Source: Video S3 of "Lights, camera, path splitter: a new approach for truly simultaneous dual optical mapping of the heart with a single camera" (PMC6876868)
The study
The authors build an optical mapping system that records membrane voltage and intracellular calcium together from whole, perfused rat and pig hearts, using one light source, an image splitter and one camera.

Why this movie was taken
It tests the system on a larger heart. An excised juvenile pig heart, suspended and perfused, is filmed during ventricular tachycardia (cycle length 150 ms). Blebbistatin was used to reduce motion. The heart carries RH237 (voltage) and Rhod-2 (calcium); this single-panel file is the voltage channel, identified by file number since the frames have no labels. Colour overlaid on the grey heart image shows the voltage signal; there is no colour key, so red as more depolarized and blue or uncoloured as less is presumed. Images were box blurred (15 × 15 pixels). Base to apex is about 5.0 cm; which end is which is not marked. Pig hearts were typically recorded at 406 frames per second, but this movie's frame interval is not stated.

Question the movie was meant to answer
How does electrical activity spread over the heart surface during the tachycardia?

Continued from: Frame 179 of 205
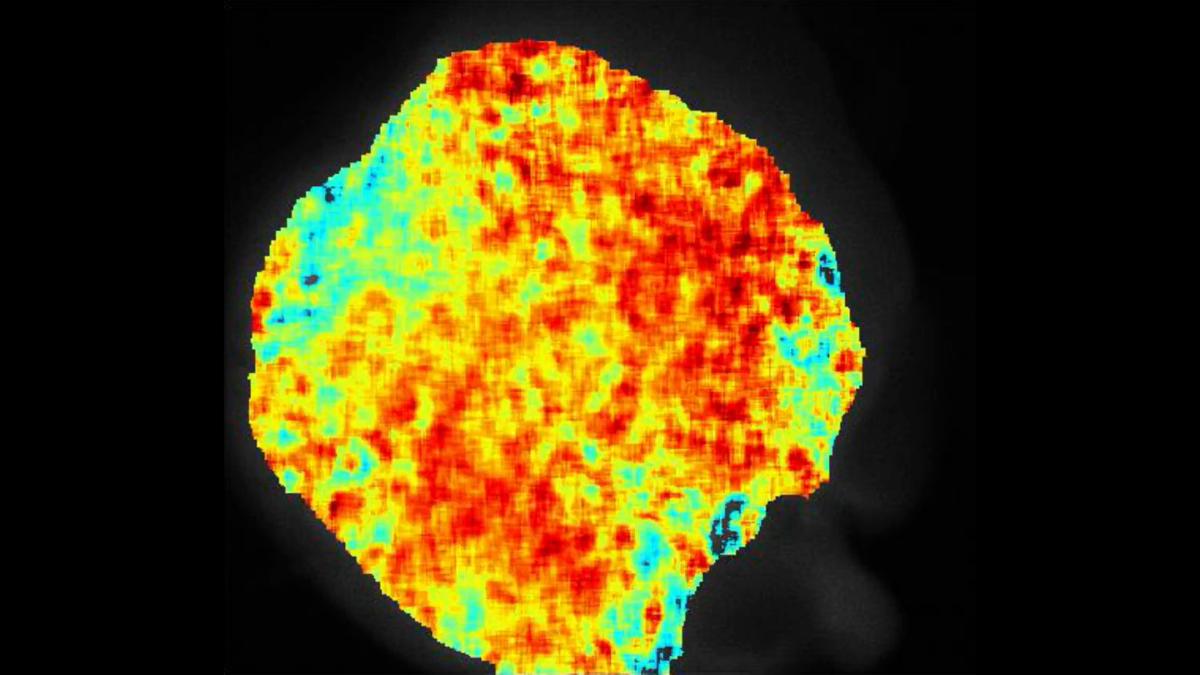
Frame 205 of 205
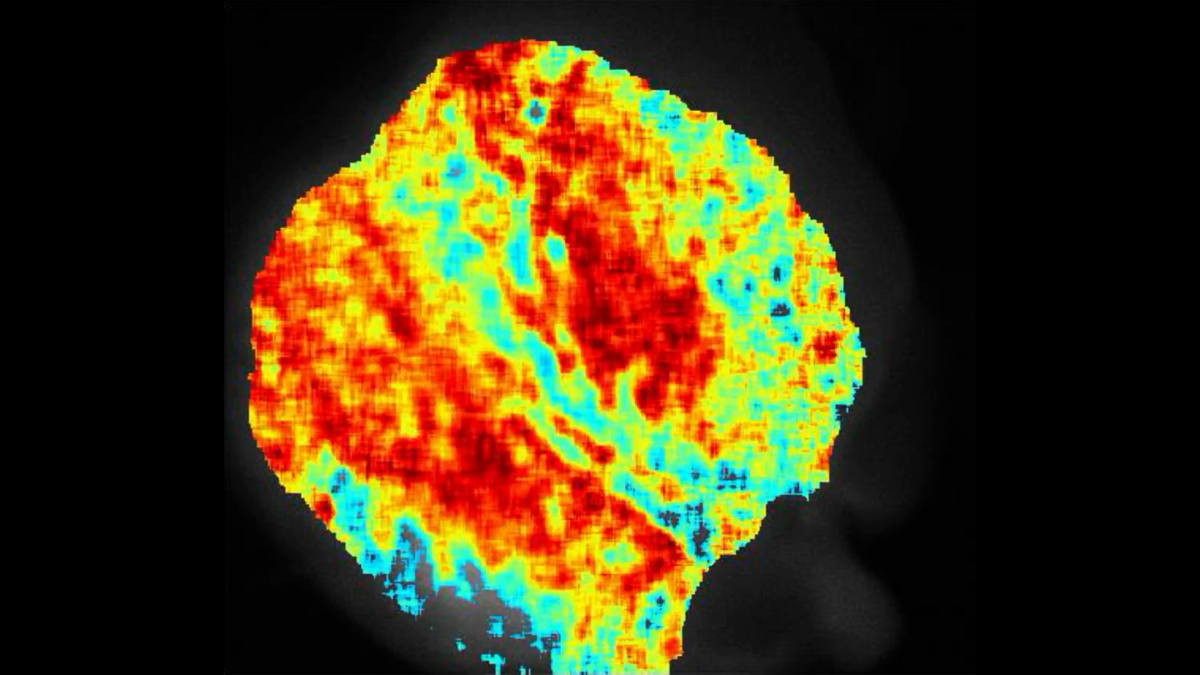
The tachycardia ends the movie on the route it began with, caught mid-crossing. After full recovery of the flank, its upper edge fired first while the lower end still held the old wave's tail, with low-signal muscle between them. Depolarization filled the upper flank and ran down the edge, then swept past the diagonal strip to the centre. The lower end and far margin are now still waiting to fire, broadly as they were 13 to 14 frames earlier, and waves over the whole movie are 13.9 frames apart on average.

The strip has again moved back to brightening between resting regions and is dim now that both sides are depolarized. It brightens about every 12 frames throughout, so it drifts in and out of step with the waves and probably reports motion at its own rate. The front did not slow there: it passed from the entry edge to the muscle beyond the strip in about 5 frames, no longer than in earlier beats, and the two sides of the strip nearer the notch fired almost together.

The first muscle to lose RH237 signal in this beat lies inside the upper flank, beside the strip, rather than at the edge. The edge recovered first in the other beats examined, so motion spreading from the strip is a likelier cause than locally shorter action potentials.

Fifteen waves have entered by this surface route, the last still crossing, without a change of course. Whether a focus, deep breakthrough or hidden circuit drives it remains unresolved.

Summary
The pig ventricle behaves as one electrically coupled sheet. Sodium current fires each cell, gap-junction current excites its neighbours, calcium current holds the plateau, and potassium currents restore excitability. RH237 shows only the voltage; the currents are inferred from other work. In the companion Rhod-2 movie of the same episode, calcium rises along the same route slightly after voltage (about 0.7 frame), which supports reading high overlay values as depolarization.

The movie opens on a recovering tail (frame 1). A new wave enters at the edge of one flank by frame 4, crosses the centre by frame 8 and reaches most of the surface by frame 11. The far margin and the end beside the notch fire last. By frame 15 recovery follows from the entry flank, broadly in firing order.

Fifteen waves enter this way, the last still crossing at the end, spaced 13.9 frames apart on average, with none missed and no alternation. If each is one 150 ms cycle, a frame lasts about 11 ms, the movie covers about 2.2 s, the lower end fires about 90 ms after entry and the far margin about 70 ms after it. Straight-line speed is about 0.35–0.55 m/s, within the 0.27 m/s across and 0.65 m/s along fibres measured on paced, healthy pig epicardium (PMC6553519).

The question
The movie answers this partly. The surface route is clear: activity enters at one flank, spreads through the centre and reaches the far margin and the end beside the notch last. Frames 4–15 show one full passage. Frames 52 and 205 catch the same late regions still waiting, and frame 151 shows the flank recovering while the far side stays depolarized. The kymograph confirms that every wave reaches the far margin.

The mechanism is not resolved by this view. The authors' caption to the companion calcium movie describes circus movement with wave collision. Here no pivot lies on the visible surface, and surface activation fills only about 90 of each 150 ms. If the wave is re-entrant, it must spend the other 60 ms or so on the hidden side, in deeper muscle or in a path too weak to see. A focus or deep breakthrough would look the same. Noise, motion and the missing colour key also limit the precision of the front's position.

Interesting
1. The entry flank falls to low voltage before each new wave, while late regions are still depolarized. This could mark a short interval of recovered excitability that lets the rhythm persist. I am moderately sure of the pattern but not its role. Timed premature stimuli there, with panoramic mapping, could show whether they reset or end the tachycardia.

2. A diagonal strip brightens about every 12 frames (near 130 ms), not every 13.9, so it is bright between resting muscle near frames 47, 118 and 200 but bright with depolarized muscle near 95 and 166. The same rhythm appears at the notch rim, along the heart's edge and, in the calcium movie, in the lobe beside the notch. Motion with its own timing is likely; a chamber beating at another rate or the perfusion could drive it, and coarse time sampling could disguise its true rate. Motion tracking, ratiometric imaging and a local electrogram from the lobe would tell.

3. The front slows toward the lower end: successive lines of muscle there fire about four times farther apart in time than at mid-surface, in both dyes, giving roughly 0.25 m/s. Fibre direction, surface curvature, incomplete recovery or a front arriving from deeper muscle could explain it. I am fairly confident of the delay but not its cause. Pacing from the lower end, with fibre mapping, would distinguish these.

